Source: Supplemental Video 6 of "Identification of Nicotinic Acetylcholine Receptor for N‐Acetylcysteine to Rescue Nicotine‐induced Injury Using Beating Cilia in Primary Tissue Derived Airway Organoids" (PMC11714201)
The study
The authors grow airway organoids from patients' bronchial tissue, with cilia on the outer surface, expose them to cigarette smoke, cigarette condensate or nicotine, and test N-acetylcysteine (NAC), using ciliary beating as a readout.

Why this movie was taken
It mimics smoking with inhaled treatment. Organoids at an air-liquid interface were exposed to the gaseous phase of smoke (one cigarette burned per hour for 3 h). Top row: smoke. Bottom row: NAC aerosol given before smoke, once an hour for 3 h. Columns: 0, 1, 2 and 3 h, played side by side, so playback does not run from 0 to 3 h. Label-free bright field, no fluorescent marker. Methods give 100X oil, 10 s recordings and 1 ms intervals, but also 50 ms exposure, so the true frame interval and playback speed are uncertain. Scale bar 25 µm. The paper's analysis aligns frames to the first; whether this video was aligned is not stated, but rotated panels with black corners could come from that.

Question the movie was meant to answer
How does ciliary beating compare over 3 h of smoke exposure with and without NAC aerosol?

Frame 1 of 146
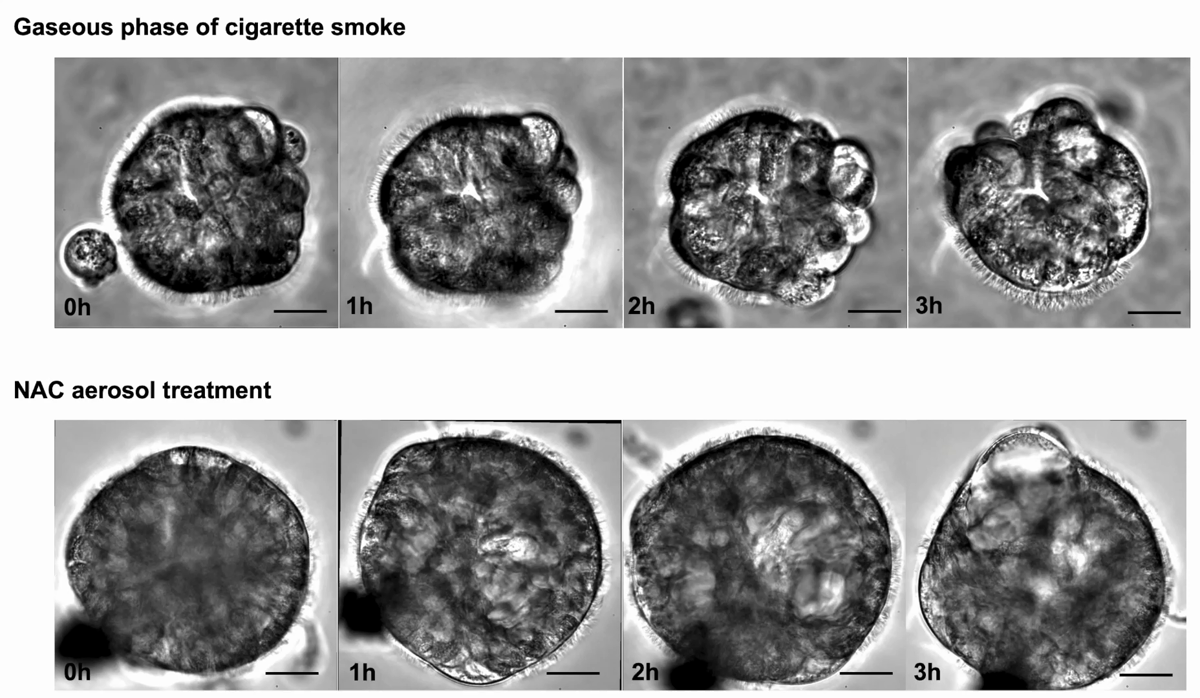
Each organoid is a ball of human bronchial epithelium turned apical side out, so its multiciliated cells carry their cilia on the outer surface, where the fine fringe is visible around much of the rim in both rows. In airway epithelium, dynein motors burn ATP to slide the microtubule doublets of each axoneme, and the coordinated beat moves mucus. Gas-phase smoke brings oxidants and reactive aldehydes that, in other studies, deplete glutathione and impair beating; NAC supplies cysteine for glutathione and may also scavenge some of these species. The experiment asks whether NAC given beforehand preserves the beat over three hourly exposures.

Cilia are still present at every hour in both rows, so smoke has not stripped the surface bare, but a single frame cannot tell beating cilia from stalled ones. The smoke-only organoid already has rounded cells or blebs bulging from one side at 0 h, and these look more prominent at 2 and 3 h, possibly from injury or cell extrusion, though rotation or focus could contribute. The NAC organoid is larger and smoother, yet shows clearer internal patches from 1 h and a translucent bulge at 3 h, perhaps fluid-filled. The two organoids differed from the start, so each is best compared with its own 0 h.

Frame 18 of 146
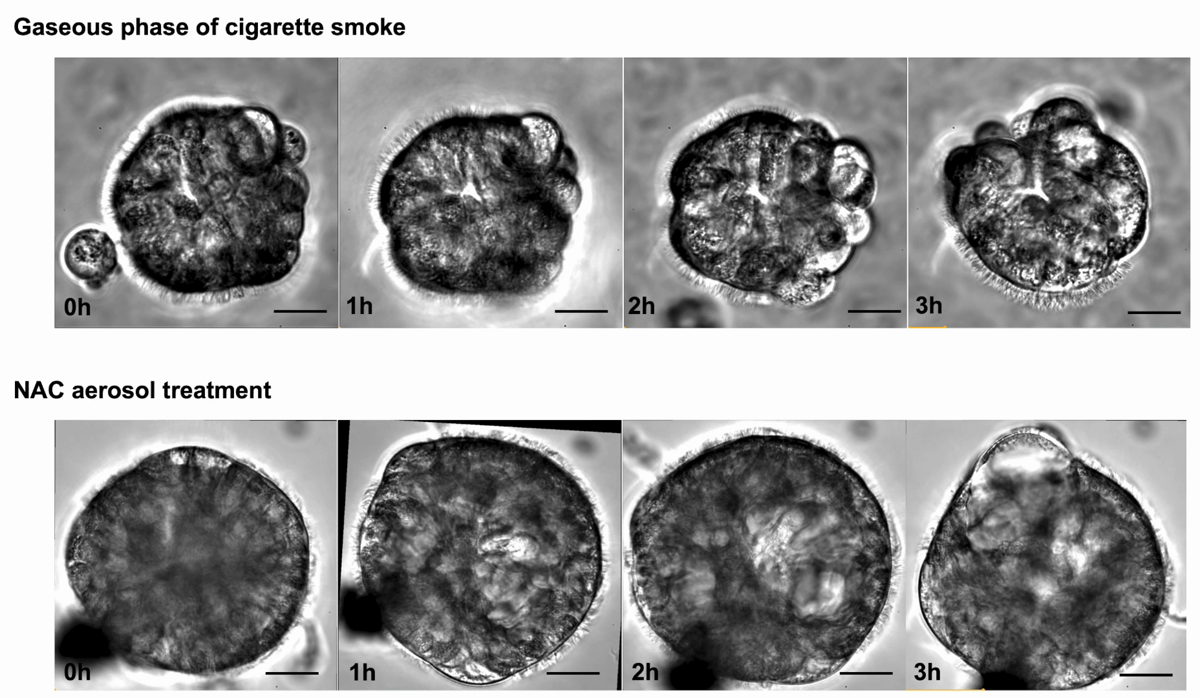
Cilia on the smoke-only organoid beat over less and less of its surface from hour to hour and stand still at 3 h, while those on the NAC-treated organoid beat at every hour. At 0 and 1 h the smoke-only fringe rearranges with each new image along roughly two thirds, then half, of the rim. At 2 h motion is left in two patches, together about a third of the rim, with a quiet stretch between them that is partly out of focus. At 3 h a dense coat of cilia is sharply resolved and no cilium visibly bends. Rapid beating would blur these strands, so they have probably stalled, with their shafts still in place. With NAC, most of the rim is still beating at 3 h.

The NAC-treated organoid at 1 h also turns as a whole: its cells hold their place while the surrounding image border tilts by about 2.6°. The video was therefore probably aligned to the organoid, which shows its rotation in reverse. Unbalanced ciliary thrust is the likely cause, though flow or drift could contribute. The smoke-only organoid beats at 0 and 1 h without turning, so turning is not needed for beating. The bulges and clear patches do not visibly change.

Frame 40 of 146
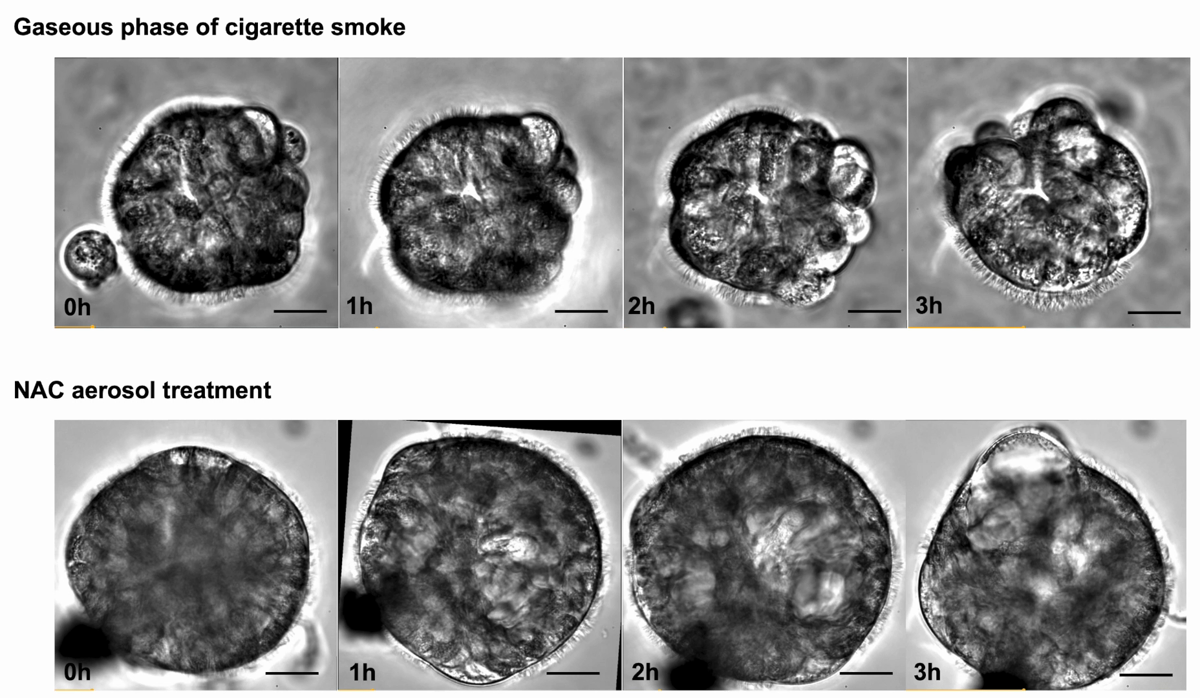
The NAC-treated organoid at 1 h nearly pauses in its turn and then resumes: its cells keep their positions while the image border stays near 3.3 to 3.7° until about frame 35, then reaches 4.2°. Its cilia keep beating through the pause, so the turn does not simply follow ciliary activity; contact with the attached dark material or a shift in flow could hold it back. A small fragment beside this organoid drifts about 10 µm toward the ciliary coat, in the same sense as the organoid's own turn but faster. Local ciliary flow could draw it in, but a wider current could carry both, so this single particle does not settle what drives the rotation.

The beating pattern otherwise holds. Smoke-only cilia move at 0 and 1 h, in two patches at 2 h and not at all at 3 h, while NAC-treated cilia move at all four hours. At 0 h the separate rounded body touching the smoke-only organoid rocks in place by up to about a micrometre, probably jostled by the beating cilia beside it.

The cell bulges neither grow nor detach, so swelling or extrusion, if occurring, is too slow for these brief recordings.

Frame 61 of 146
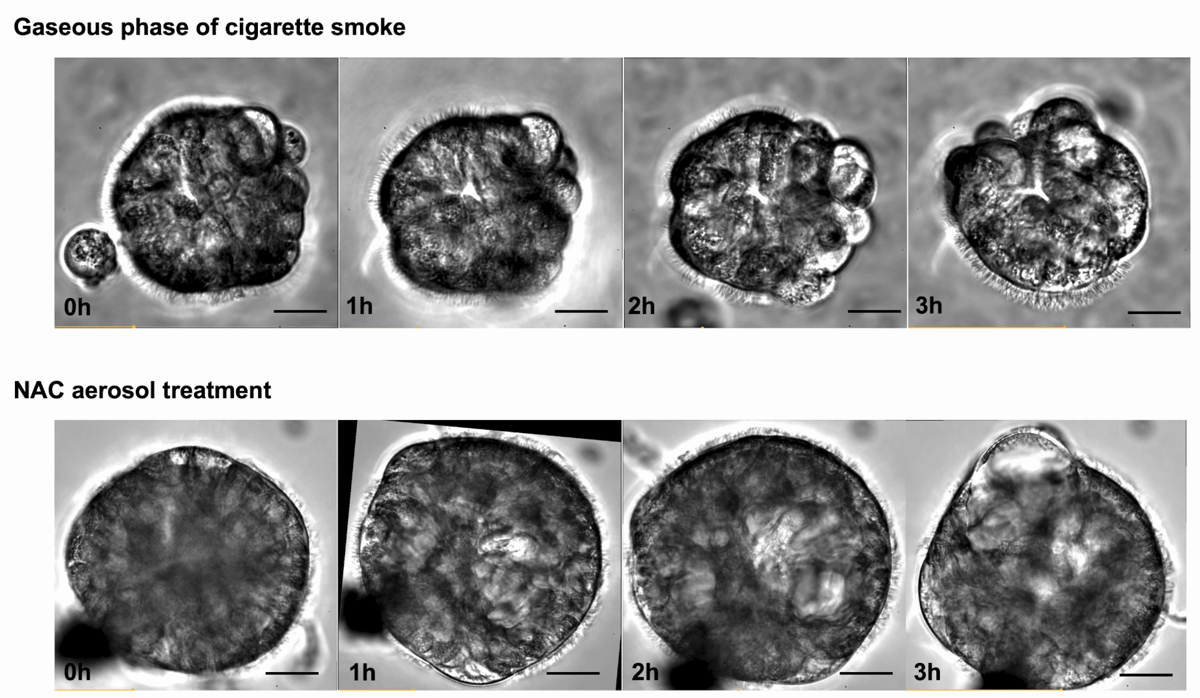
The cilia of the 3 h smoke-only organoid remain stalled: their individual strands keep the same shape and angle, while NAC-treated cilia at 3 h rearrange continually. The smoke-only coat opposite the bulges is still dense, so function has been lost without wholesale loss of cilia. Poor ATP supply, oxidized or aldehyde-modified axonemal proteins, lower cAMP and a drying surface could each stop dynein-driven bending, and the movie reports none of them. In other human bronchial cultures, beat frequency was about 1.3 Hz three hours after smoke, against 4.2 Hz in air controls, and adding liquid to the apical surface restored it [PMC4628339]. Loss of surface liquid is therefore a real alternative to direct damage to the cilia.

The NAC-treated organoid at 1 h turns by a further 1.2° or so, probably under a small imbalance of ciliary thrust. The fragment that had drifted toward it reaches the outer edge of the fringe and is lost from view by about frame 50, swept into the cilia or out of focus.

Cell layers, bulges and clear patches keep their shape. Only about one in three movie frames carries a new image, at uneven intervals, so beat frequency cannot be read even where beating is obvious.

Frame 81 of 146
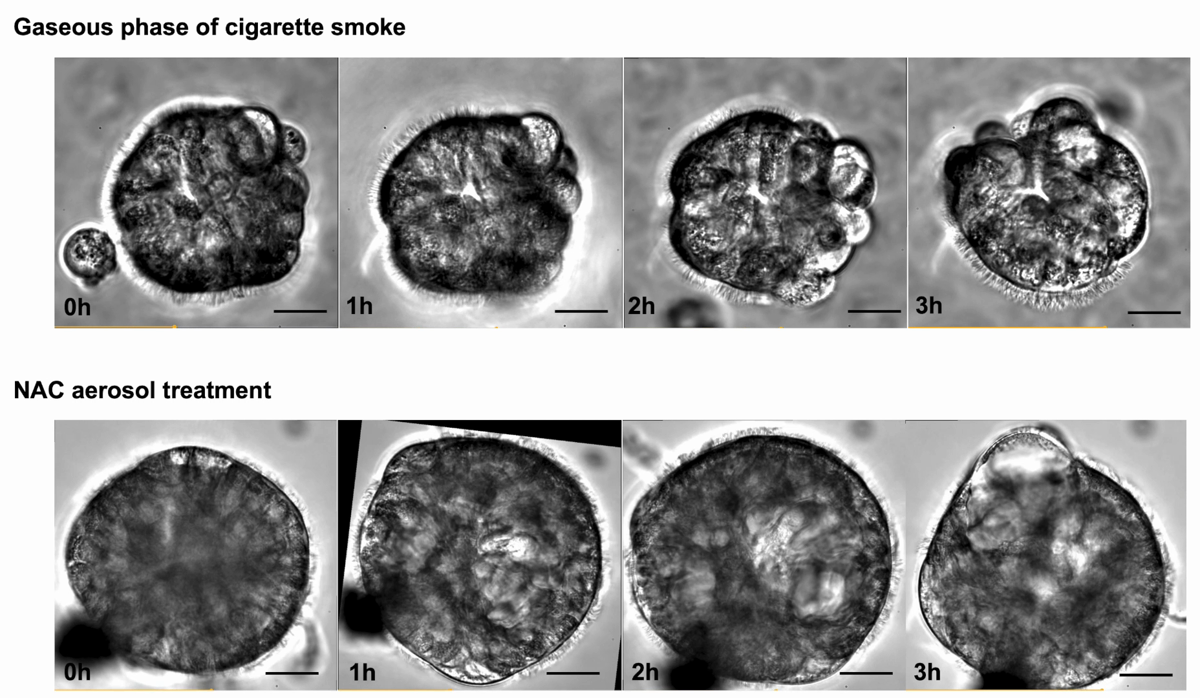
The NAC-treated organoid at 1 h is still turning, probably under the continuing push of its cilia: its cells stay registered while the image border tilts about 1.3° more. At this scale viscosity overwhelms inertia, and a ball of epithelium cannot coast. Turning therefore needs a force that keeps acting, either cilia spending ATP or an external flow.

Beating alone is not enough to turn an organoid. Cilia beat vigorously on the smoke-only organoid at 0 and 1 h and on the NAC-treated one at 0, 2 and 3 h, yet none of these turns comparably. Their thrusts may cancel, or contact may hold them; the dark material touching the NAC-treated organoid is one candidate. The 3 h smoke-only organoid is different, because with no cilium visibly moving it has no ciliary thrust to use.

The loss of beating with smoke remains graded by hour: continuous along the ciliated rim at 0 and 1 h, restricted to two patches at 2 h and absent at 3 h. The surviving patches at 2 h suggest that multiciliated cells do not all fail at once, although part of the rim between them is out of focus. NAC-treated cilia show no such loss. The bulges are unchanged.

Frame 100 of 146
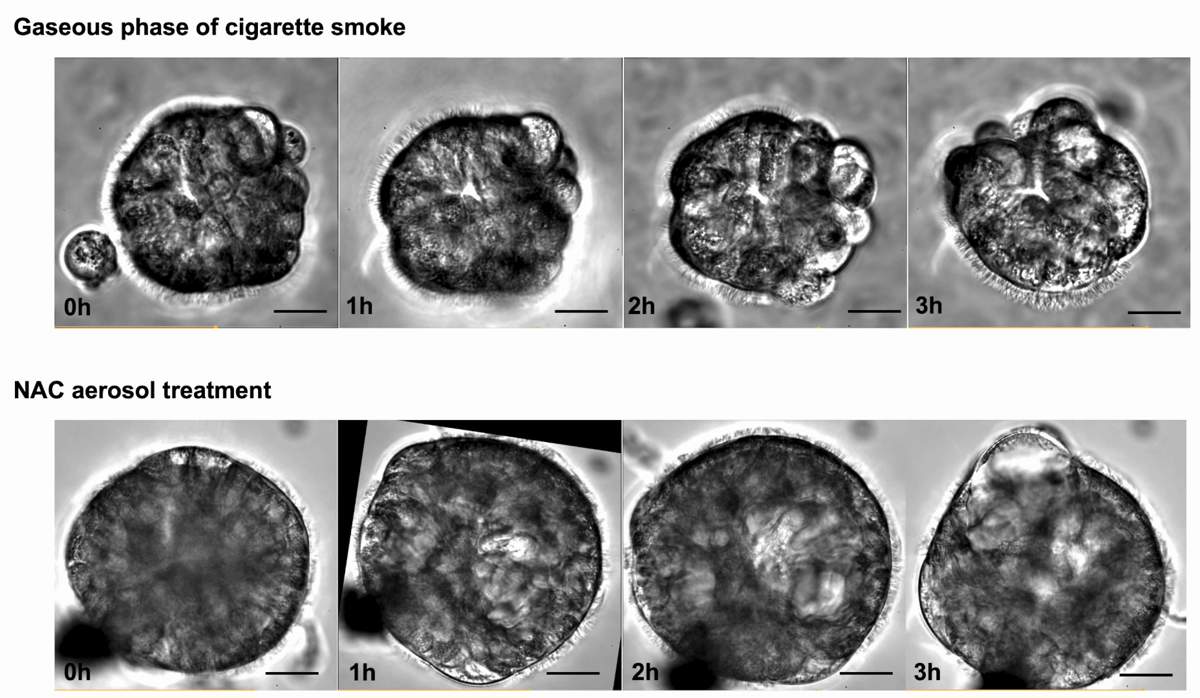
NAC-treated cilia go on beating over most of the rim at 3 h while smoke-only cilia at 3 h stay still, so in this pair of organoids NAC given before smoke goes with preserved motility. That is the result expected if NAC replenishes cysteine for glutathione or removes reactive smoke products, but an aerosol also wets the surface, and the movie cannot separate these. The bulging side of the smoke-only organoid shows little or no beating even at 0 h. The later loss is different, because it affects the side that was beating at 0 and 1 h.

The NAC-treated organoid at 1 h turns by nearly 2° more, one of its quicker stretches, with a small step back on the way; its ciliated cells are probably still supplying ATP to their dyneins. The dark material at its edge keeps its place against the cells to within about a micrometre rather than following the border, so it is probably stuck to the epithelium and carried around with it. That weakens my earlier suggestion that it restrains the organoid, at least at 1 h; contact elsewhere could still hold it at 2 and 3 h.

The bulges and the translucent bulge at 3 h are otherwise unchanged.

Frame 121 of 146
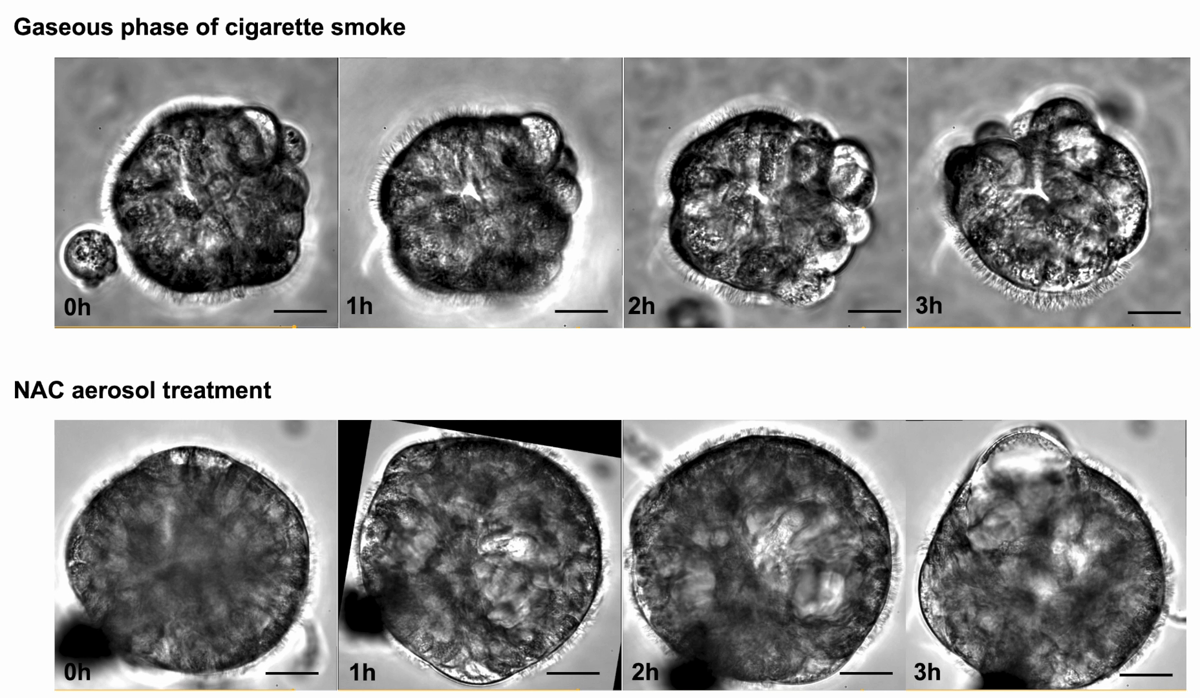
The NAC-treated organoid at 1 h keeps turning, probably under its cilia's unbalanced thrust. Its cells and the attached dark material hold register while the image border tilts by about another degree, with brief small reversals on the way. The border is now about 9.4° from level, nearly 9° more than at the start.

For an organoid roughly 115 µm across, that total carries its surface only about 9 µm, around the length of one airway cilium. In other airway preparations, a ciliary tip sweeps several micrometres in every beat, so very little of the ciliary work probably goes into turning the tissue; most would drive fluid or cancel between cells pushing different ways. Slow external flow is not excluded.

The NAC organoid's translucent bulge at 3 h carries no visibly beating cilia, although cilia beat along much of the rest of that rim. The bulge may be a blister of unciliated or stretched cells, or its cilia may lie out of focus. At 0 h the separate rounded body keeps rocking against the smoke-only organoid, whose cilia beat beside it. At 3 h the smoke-only cilia remain motionless, while the NAC-treated cilia still beat.

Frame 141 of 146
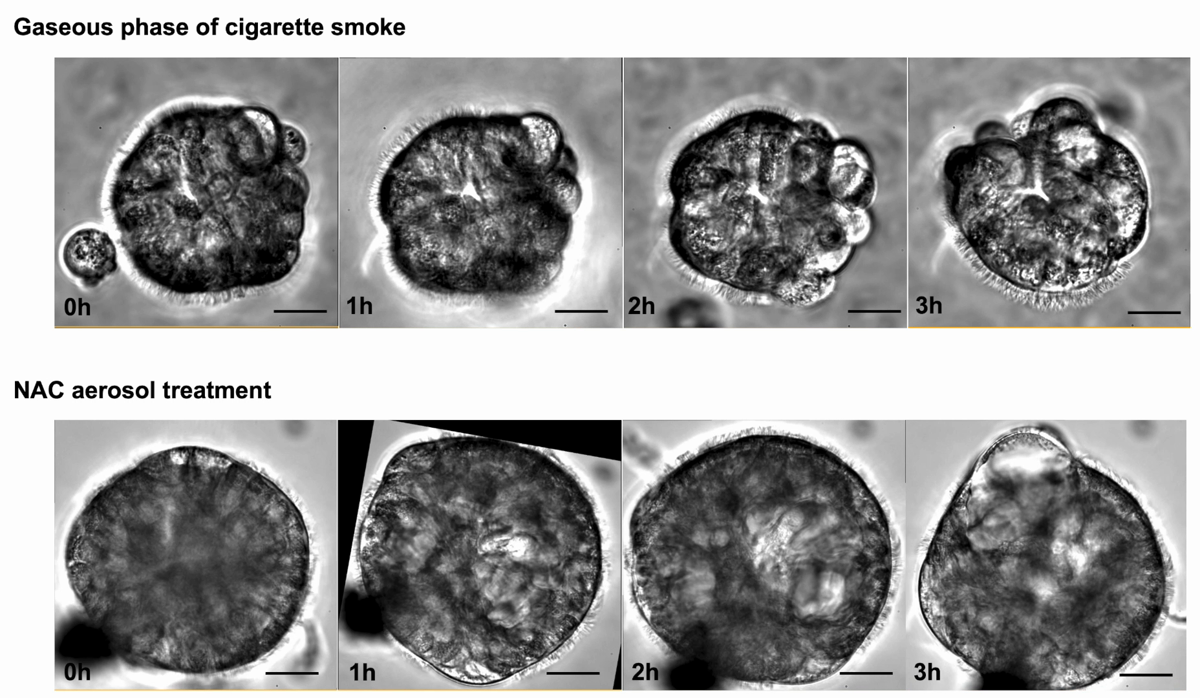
The NAC-treated organoid at 1 h slows and stalls. Its image border reaches about 10.7° by frame 135, holds there, then slips back by about half a degree, while its cilia keep beating. The torque on the tissue has therefore come into balance, or something now resists it, without any visible loss of ciliary motion. As in the earlier pause, turning is a poor measure of beating.

Across the hours, the smoke-only organoid's bulges and the dense ciliary coat opposite them both sit about a quarter turn further round at 3 h than at 2 h. The epithelium probably turned as a whole between recordings, by its remaining ciliary thrust or through handling. The pale three-armed mark near its middle does not turn with them: it lies at nearly the same place in the field at every hour, so it is probably optical rather than a cleft in the tissue. Permanent attachment becomes a weaker explanation for the lack of rotation within the clips.

The 3 h smoke-only cilia are present but still, even though an out-of-focus body beside that organoid has drifted, which shows that the recording is live. NAC-treated cilia at 3 h beat until their own recording stops near frame 137. How fast the moving cilia beat is unresolved.

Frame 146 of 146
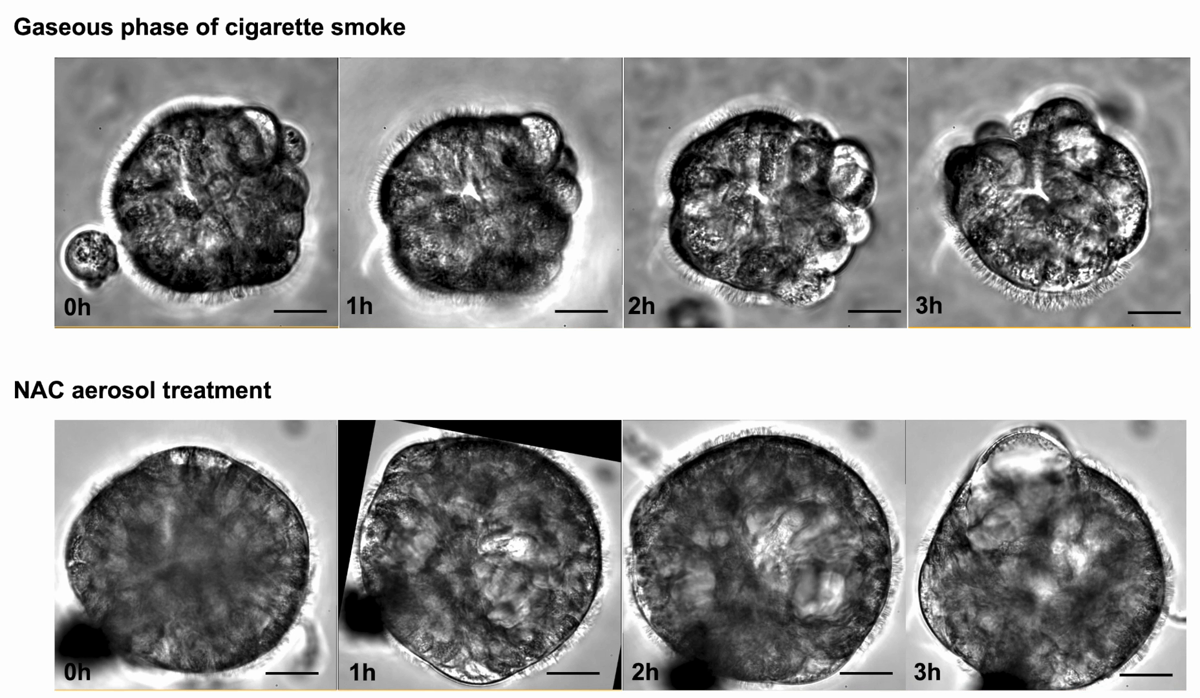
The NAC-treated organoid at 1 h makes no clear net turn over this last short stretch: its border returns to about 10.6°, where it stood around frame 135. Its cilia still beat, as do those of the smoke-only organoid at 0, 1 and, in patches, 2 h, and the NAC-treated organoid at 0 and 2 h. The NAC-treated cilia at 3 h no longer move here because that recording has ended, not because they stopped. The 3 h smoke-only cilia were already motionless in every earlier image.

In this clip, three hours of gas-phase smoke leave a ciliated surface that no longer beats, while the organoid given NAC beforehand keeps beating over most of its rim. Smoke has therefore disabled movement before removing the cilia, as other work finds that smoke can slow cilia in human bronchial cultures [PMC4628339]. Whether these cilia could start again, for example after fresh liquid or more time, is not tested here. Beat frequency is unresolved, so a partial slowing in the moving cilia could be missed.

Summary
Human airway organoids carry multiciliated cells on their outer surface. From other work, axonemal dyneins spend ATP to bend each cilium, and inhaled oxidants and aldehydes can impair this; NAC can supply cysteine for glutathione [PMC10376274]. Both organoids keep a ciliary fringe from 0 through 3 h, but only the NAC-treated one keeps it moving. Smoke-only cilia beat along about two thirds of the rim at 0 h, half at 1 h and over a third at 2 h, and stand still at 3 h. NAC-treated cilia beat along most of the rim at all four hours. Within each clip the pattern is constant, so the loss happens between recordings. The smoke-only epithelium has rounded bulges at 0 h, more prominent at 2 and 3 h; the NAC-treated organoid gains a translucent bulge by 3 h.

The NAC-treated 1 h organoid also turns as a whole. Its cells stay registered while the image border tilts from under 1° at frame 1 to about 10.7° at frame 135, with pauses and small reversals, then levels off. Unbalanced ciliary thrust is the likeliest cause; external flow is possible. Seconds per frame are unknown.

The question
The movie answers whether cilia beat, but not how fast. With smoke alone, beating shrinks at 2 h (frames 1–146) and is absent at 3 h, where the cilia are dense, sharply resolved and unchanged from image to image. A body drifting beside them shows that the recording is live. With NAC, beating persists at 3 h; its apparent stop after about frame 137 is the end of that recording. This supports protection by NAC aerosol in this pair of organoids. Companion movies agree: another smoke-only organoid and one smoked with 0 mM liquid NAC also show no beating at 3 h, while an unexposed control and organoids given 0.5 or 1 mM NAC still beat. Beat frequency and amplitude are not readable, because only about one in three frames is new and the intervals are uneven. The row comparison is one organoid each, of different size and shape, with no vehicle-aerosol control here.

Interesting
1. Smoke-only cilia stall while still in place. Oxidative or aldehyde damage, ATP shortage, lower cAMP or loss of surface liquid could do this. In other bronchial cultures, apical liquid restored smoke-slowed beating [PMC4628339], so NAC aerosol might also help simply by wetting the surface. The stall is nearly certain, its cause a guess. Vehicle aerosol, rehydration of stalled cilia, and ATP and glutathione measurements would separate these.

2. At 2 h the surviving beat is confined to two patches. Multiciliated cells may differ in antioxidant capacity or exposure. Confidence is moderate, since part of the rim between the patches is out of focus. Imaging several planes with a glutathione or oxidant reporter would test it.

3. The NAC organoid turns at 1 h but not visibly at 0, 2 or 3 h, although its cilia beat at all hours, and its turn pauses while beating continues. Turning therefore probably reports thrust balance and contact, not beat strength. A fragment drifted toward its cilia in the direction of the turn (frames 9–47), which fits either ciliary or external flow. Tracer beads, unaligned recordings and reversible dynein inhibition would decide.

